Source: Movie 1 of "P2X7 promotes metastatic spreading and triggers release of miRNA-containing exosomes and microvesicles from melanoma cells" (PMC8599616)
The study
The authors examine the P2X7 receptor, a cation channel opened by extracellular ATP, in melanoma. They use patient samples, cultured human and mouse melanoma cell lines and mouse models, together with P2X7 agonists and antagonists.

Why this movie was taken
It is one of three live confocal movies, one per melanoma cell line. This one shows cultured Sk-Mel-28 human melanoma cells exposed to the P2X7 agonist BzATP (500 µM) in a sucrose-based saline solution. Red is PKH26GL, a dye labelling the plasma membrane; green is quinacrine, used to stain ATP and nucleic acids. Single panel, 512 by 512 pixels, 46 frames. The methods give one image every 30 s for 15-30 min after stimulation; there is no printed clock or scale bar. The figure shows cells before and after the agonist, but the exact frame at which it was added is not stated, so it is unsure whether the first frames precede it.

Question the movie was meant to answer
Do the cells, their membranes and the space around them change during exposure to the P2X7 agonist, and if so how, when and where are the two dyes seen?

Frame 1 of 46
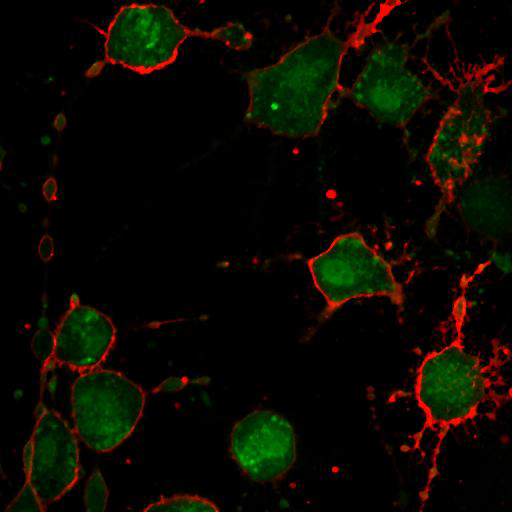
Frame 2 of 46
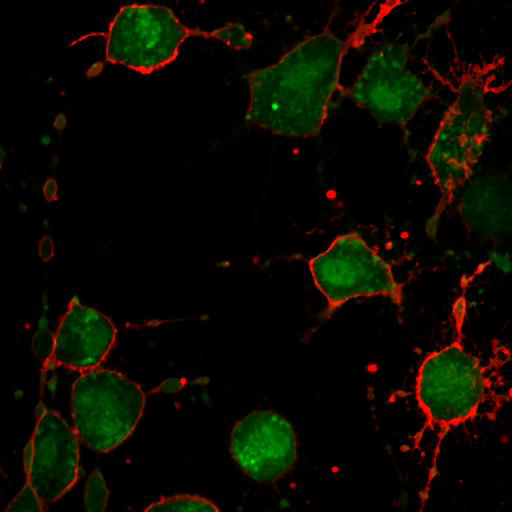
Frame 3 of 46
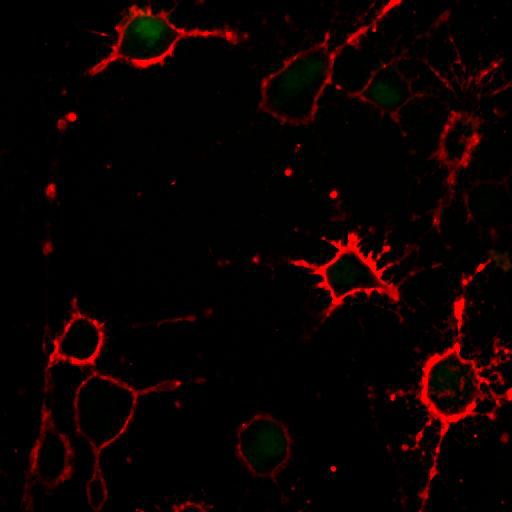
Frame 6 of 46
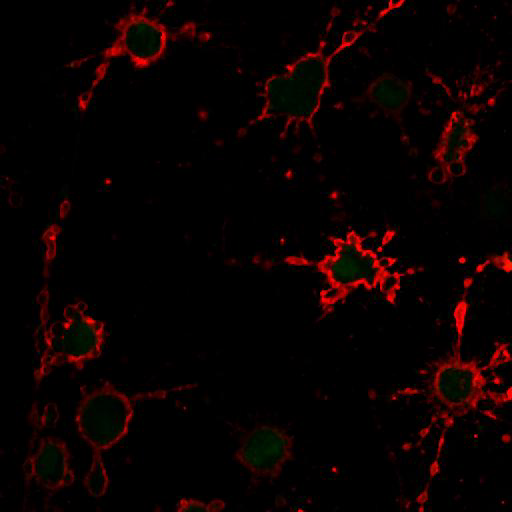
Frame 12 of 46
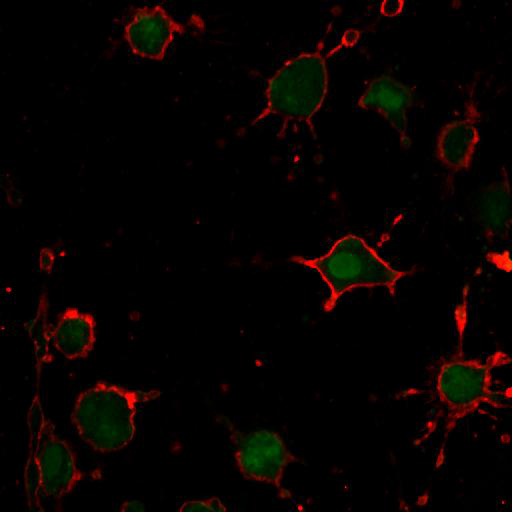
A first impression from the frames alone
Quinacrine loss and cell shrinkage come apart, in opposite orders in different cells. In frame 3 the large lower-left and lower-right cells have lost nearly all quinacrine while their PKH26 outlines are still close to starting width. The large lower-left cell contracts further by frame 4, and the lower-right body contracts clearly only between frames 4 and 6. The uppermost left cell does the reverse: it is already flattened and contracted in frame 3 but keeps visible quinacrine until frame 4. Dilution or loss of cytoplasm with volume therefore cannot by itself explain the dimming. Two partly independent processes are likely, for example dye efflux, quenching or a pH change alongside ion-driven volume loss or contraction. The notes treat them largely as one event.

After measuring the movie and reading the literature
Dye fades before cells shrink; reversal not shown
When the P2X7 agonist is apparently added, green dye loss runs ahead of shrinkage in six of seven outlined melanoma cells and level with it in the seventh, so the proposed reversed order is seen in none.

What could not be tested comes first: these movies have no vehicle or antagonist control, no z-stack and no stated scan time, so cause and P2X7 dependence stay open.

At frame 3 the Sk-Mel-28 cells abruptly dim in green and contract. The first reader saw two orders: dye loss first in two lower cells, shrinkage first in the uppermost left cell. I outlined seven cells. Dye loss is ahead of contraction in six and about level in one; shrinkage is ahead in none. The top cell has completed 61% of its area loss and 67% of its dye loss by frame 3; the lower-left and lower-right cells have completed 56% and 47% of area loss and nearly all dye loss (derived). The late contraction of the lower-right cell, 0.69 to 0.36 between frames 4 and 6, is real. So the difference between cells is partly there, but the reversal is not.

Why does the top cell keep more green? In frame 3 green falls down the first 100 rows, and the trend is gone in frame 4; across 11 cells rho with row is -0.75 (p 0.007). Frame 29 shows rows are recorded in sequence. Scanning the top first, during the fall, is therefore the leading inference, at 55%. My own tests weaken it: without the three top cells rho is -0.38 (p 0.35), only two of those three show the gradient internally, more than half of it persists at frame 4, and Movie 2 shows none at cell level. A later dye loss in that one cell remains possible.

The broader point, that dimming is not caused by volume loss, holds but is nearly expected: shrinkage should concentrate a retained dye. Movie 3 shows the separation best. In three of three measured B16-F10 cells or clusters, area is 0.95-1.00 at frame 4 while green is 0.54-0.69; contraction follows slowly. One debris object brightens meanwhile, though another dims, so a gain change alone is unlikely. Movie 2 dims in 11 of 11 boxed cells, contraction unmeasured.

Mechanism is unknown. NH4Cl and bafilomycin attenuate punctate quinacrine, so pH, bath exchange, quenching and efflux are all open, and focus shift contributes.

The paper uses these movies for vesicle release; Fig. 5A skips from 0' to 11', and Fig. 5C shows dimmed B16-F10 cells at 2' without comment. Fig. 6 holds no live imaging. The nearest paper opened uses the same dyes and agonist in colon carcinoma. What is left as new is a small, uncontrolled timing result; the proposed opposite order is not supported.

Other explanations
1. The top cell (1 of 7) really loses dye later than the others (25%). For: its brightness asymmetry partly persists at f4 and the row trend is not significant without the top cells. Against: neighbours on the next rows are intermediate (0.21, 0.23). Even if true, it is a lag in dye, not a reversed order.
2. Agonist or fluid front from the lower edge (15%). For: would also give a row trend. Against: area at f3 does not fall with row in that sense (rho +0.57, p 0.18, n=7). In Movie 2, lower cells recover more at f4-f5 (rho 0.72, 0.83), which scan delay or a spatial gradient could both give.
3. Focus shift: contributes. For: one red debris spot almost vanishes by f4. Against as sole cause: sharp rings round dark interiors, and Movie 3 areas hold. Section area is not volume, so exact lead times are uncertain.
4. Gain or laser change as sole cause (under 5%): one Movie 3 debris object brightens 45.8 to 67.2 while cells halve, but another dims 33.3 to 14.9; a Movie 2 particle reads 147 in the dim f3.
5. Bleaching: green rises f1 to f2 and recovers.
6. Agonist-salt pH, bath dilution or nucleotide quenching without P2X7: untested, as plausible as efflux.

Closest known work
Nearest: PMC12322077 (opened at passages). Same dye pair and BzATP in colon carcinoma cells, with an antagonist video; passages read concern vesicle release. Left as new here: only the measured order of dye loss and section shrinkage in a few melanoma cells, uncontrolled.
PMC8454080 (opened at passages): BzATP makes microglia retract and round within minutes, reduced by an antagonist; no quinacrine.
PMC7464812 (opened at passages): NH4Cl or bafilomycin attenuates punctate quinacrine; no P2X7 or shrinkage.
PMC8863609 (opened at passages): P2X7-triggered lysosomal leakage in macrophages; a possible route, other dyes.
PMC3444318 (opened at one passage): quinacrine imaging of ATP release; no shrinkage comparison.
PMC6201912 (search summary only): motion within raster frames; same imaging principle.

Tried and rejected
My first reading, that scan timing fully explains the top cell, was cut to 55% after a check. Brightest-300-pixel green and outline-scaled halves were used to reduce shape effects. Column control: rho 0.45, p 0.17. Leave-one-out rho stays -0.67 to -0.85, but dropping all three top cells removes significance. No duplicate among f1-f4. Green below about 5 is block-compressed, so differences among the dark cells are not read. The small upper-right cell in a check was traced without a visual check and is left out of the 7. Searches for an agonist-salt pH effect found nothing usable.

